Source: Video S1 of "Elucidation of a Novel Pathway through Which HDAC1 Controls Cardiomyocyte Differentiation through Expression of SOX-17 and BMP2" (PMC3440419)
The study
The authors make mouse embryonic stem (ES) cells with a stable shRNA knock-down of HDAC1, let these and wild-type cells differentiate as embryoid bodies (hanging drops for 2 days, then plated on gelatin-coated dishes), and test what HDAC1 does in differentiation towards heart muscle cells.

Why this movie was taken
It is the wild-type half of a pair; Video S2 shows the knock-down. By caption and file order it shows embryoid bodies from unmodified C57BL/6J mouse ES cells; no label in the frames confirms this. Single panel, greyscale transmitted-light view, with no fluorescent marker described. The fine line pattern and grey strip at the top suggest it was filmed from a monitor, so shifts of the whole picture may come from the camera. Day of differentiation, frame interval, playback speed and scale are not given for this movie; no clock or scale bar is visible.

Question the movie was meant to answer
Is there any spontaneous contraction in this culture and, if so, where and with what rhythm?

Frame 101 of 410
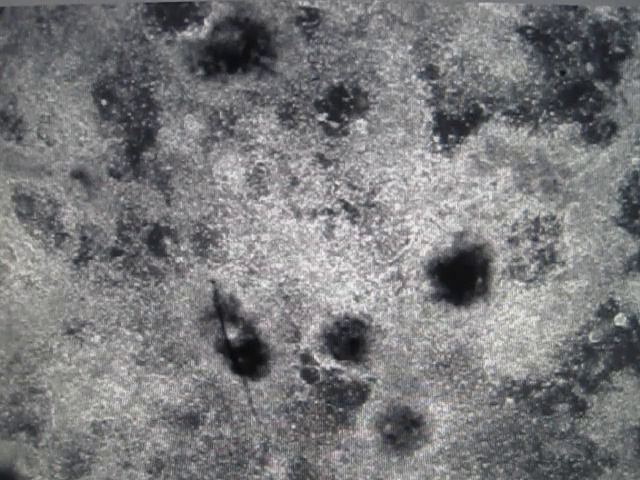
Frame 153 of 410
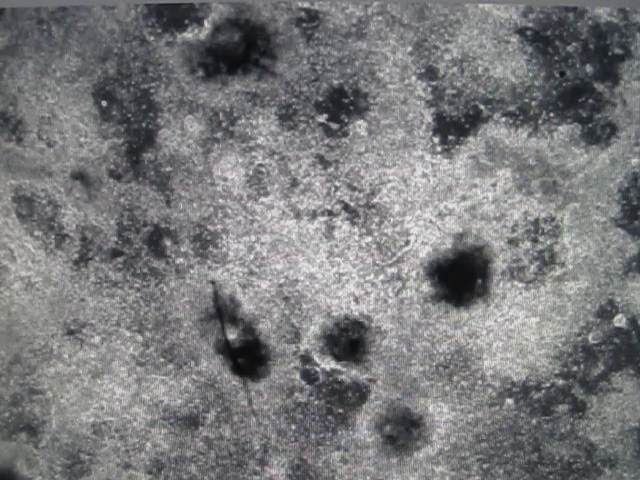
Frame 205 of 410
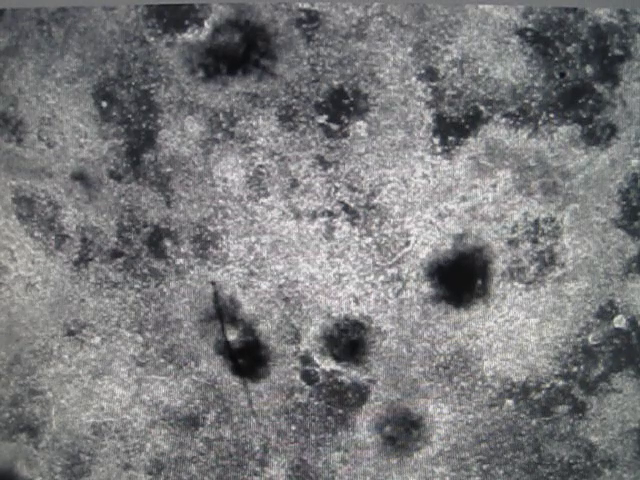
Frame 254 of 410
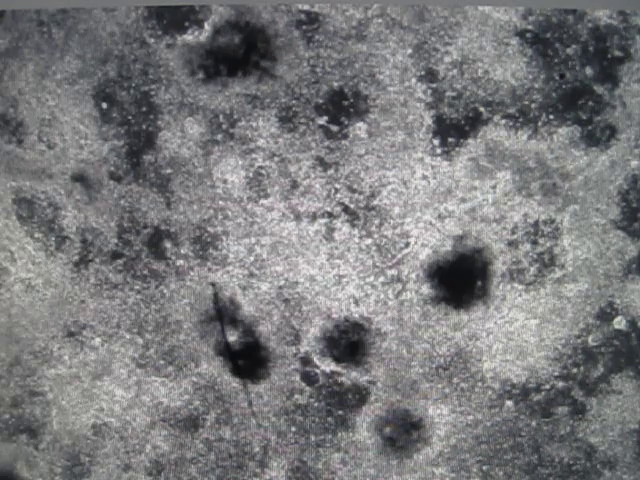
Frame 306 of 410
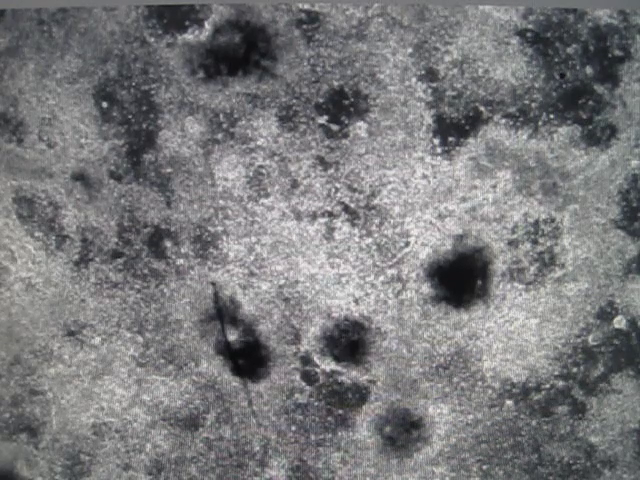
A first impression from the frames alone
The two neighbouring rhythms slip unevenly, hinting at weak coupling rather than full independence. My notes called these groups independent, but the tracked onsets suggest otherwise. From 97 to 213 the central leader averages 38.7 frames per beat. From 85 to 218 the mottled leader averages 44.3, so the phase slips about 5.7 frames per beat. Once the mottled patch fires just after the central leader (5 frames after at 218, 12 frames after at 347), the two periods converge to about 40.7 and 43.0, and the slip falls to about 2.3. It then jumps to 8 in the next cycle (intervals 37 and 45). The central intervals of 43 and 41 fall in this close-phase stretch. The edge pair keeps about 42 frames over the same stretch, so dropped frames or a change in temperature do not explain it. Slow drift near one phase followed by faster escape is what weakly coupled oscillators do just outside locking. Cardiac pacemakers in general are delayed by early electrotonic input, as in modulated parasystole. Weak electrical or mechanical coupling is my inference, from a single close passage and onsets good to about one frame.

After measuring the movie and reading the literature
Two neighbouring heart-muscle rhythms: coupling not shown
In one film of a wild-type mouse stem-cell culture, two neighbouring beating patches keep different rhythms and drift past each other unevenly, but in this single passage (8 timing steps) ordinary beat-to-beat wobble explains that about as well as a weak link does, and a distant pair shows a similarly slow stretch.

What cannot be done comes first: no test here separates weak coupling from chance, because there is one movie, one pair and one close passage of eight phase steps. Blockers, cuts and longer records are missing.

What is seen. Drift-corrected tracking of this wild-type outgrowth finds a central chain beating every 39 frames, a mottled-area group every 44, a left-edge patch every 42 and a bottom-left patch every 51. The central and mottled leaders face each other across a strip that hardly moves; in a joint fit each group's beat moves the other's tissue at about the null level.

The uneven slip is real. The mottled leader falls 4.7 frames behind at frame 218, then 8.7, 9.8, 11.1 and 19.8. Meanwhile central intervals reach 41.8 and 41.1 and mottled ones fall to 42.2 and 40.4. Timing error is under a frame. Other patches do not lengthen along with the centre, so the camera clock is not the cause.

Whether it means coupling is open. Slow steps are 3 of 4 when the mottled beat has just followed the central one and 1 of 4 elsewhere. The two longest central intervals follow early mottled beats, with p 0.041 after allowing for the chosen cutoff, in one of five directed pairs tried. That favours coupling.

Against it, the closest passage, at 175, brought an ordinary 37.8 interval and no slowing. Slip quadruples for a phase change of 0.05 cycle. Shuffled intervals give so slow a three-beat stretch in 8-9% of trials by leaders, though 4.7% by group averages. Smooth phase dependence is not detected in either direction. The central and left-edge groups, farther apart, show a slow stretch of similar rarity (p 0.049-0.052), although the same long central intervals feed both comparisons.

Power is low: simulated moderate coupling is found in a quarter to a third of records this long. The other three movies offer no second rhythm to test.

I conclude that independent areas with ordinary interval variation are enough (inference, about 75%) and that weak coupling is possible but undemonstrated. The paper's five figures and text report percent beating and calcium synchrony, not this. Independent rhythms before contact, phase overtaking of spheroids and phase resetting are published. Several minutes of recording, analysed by regressing slip on phase, then a blocker or a cut, would decide it.

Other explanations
1. Weak electrical coupling (gap junctions or non-muscle cells), just outside locking: about 17%. For: long central intervals after early M beats (2 of 2, search-corrected p 0.041), short M intervals 42.2 and 40.4 next. Against: no slowing at the closest passage, abrupt change of slip, a slow step out of phase, no smooth phase dependence; not corrected for five pairs.
2. Weak mechanical coupling through the sheet: about 5%. For: published for spheroids sharing a load. Against: almost no motion crosses; the same phase objections.
3. Crosstalk of motion shifting onsets: under 3%. The joint fit puts cross-motion near the null; the M kernel slightly exceeds its 95% null at two central positions (0.079 against 0.075, 0.071 against 0.065 px), far too small to move an onset by 2-3 frames; four central sites agree.
4. Dropped frames, playback or temperature: excluded as a shared cause.
5. Slow drift of the central rate alone: inseparable from the best explanation in one passage.

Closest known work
Nearest, opened: PMC3123623. Two cardiomyocytes not in contact beat independently and uncorrelated; joined by fibroblasts they synchronise, sometimes losing and regaining it. Same: independent rhythms, possible link through non-muscle cells. Differs: single cells on a chip.
PMC8313529 (opened): two spheroids beat independently with repeated phase overtaking, then synchronise under a shared load. Differs: human spheroids, compression.
PMC12900431 (opened): phase response curves of human stem-cell spheroids; early stimuli leave or lengthen the cycle, late ones shorten it; modulated parasystole model. Same mechanism as proposed, with controlled stimuli.
Not opened (title and abstract only): PMC8178324, PMC9541716.
Left as new: only the interval list of one unlocked pair in one mouse embryoid-body outgrowth; no new principle.

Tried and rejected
Frame-rate and keyframe artefact. A beat-triggered average showed 0.12-0.15 px of apparent central-beat motion in mottled tissue at 8-9 frames lag; a joint fit of both beat trains removed it (0.04-0.07 px), so it was the mottled group's own beats. The null trains in that fit are near-periodic, so they do not discriminate inside a group's own area; only the cross terms are used. An isolated-beat test had one event per pair and is uninformative. The first power simulation mis-paired first beats and was discarded; a check replaces it, with a hand-placed slow zone and approximate noise, so power is rough. In long simulations the slowest-run test stays weak (17-25%) while phase regression reaches 88-100%.

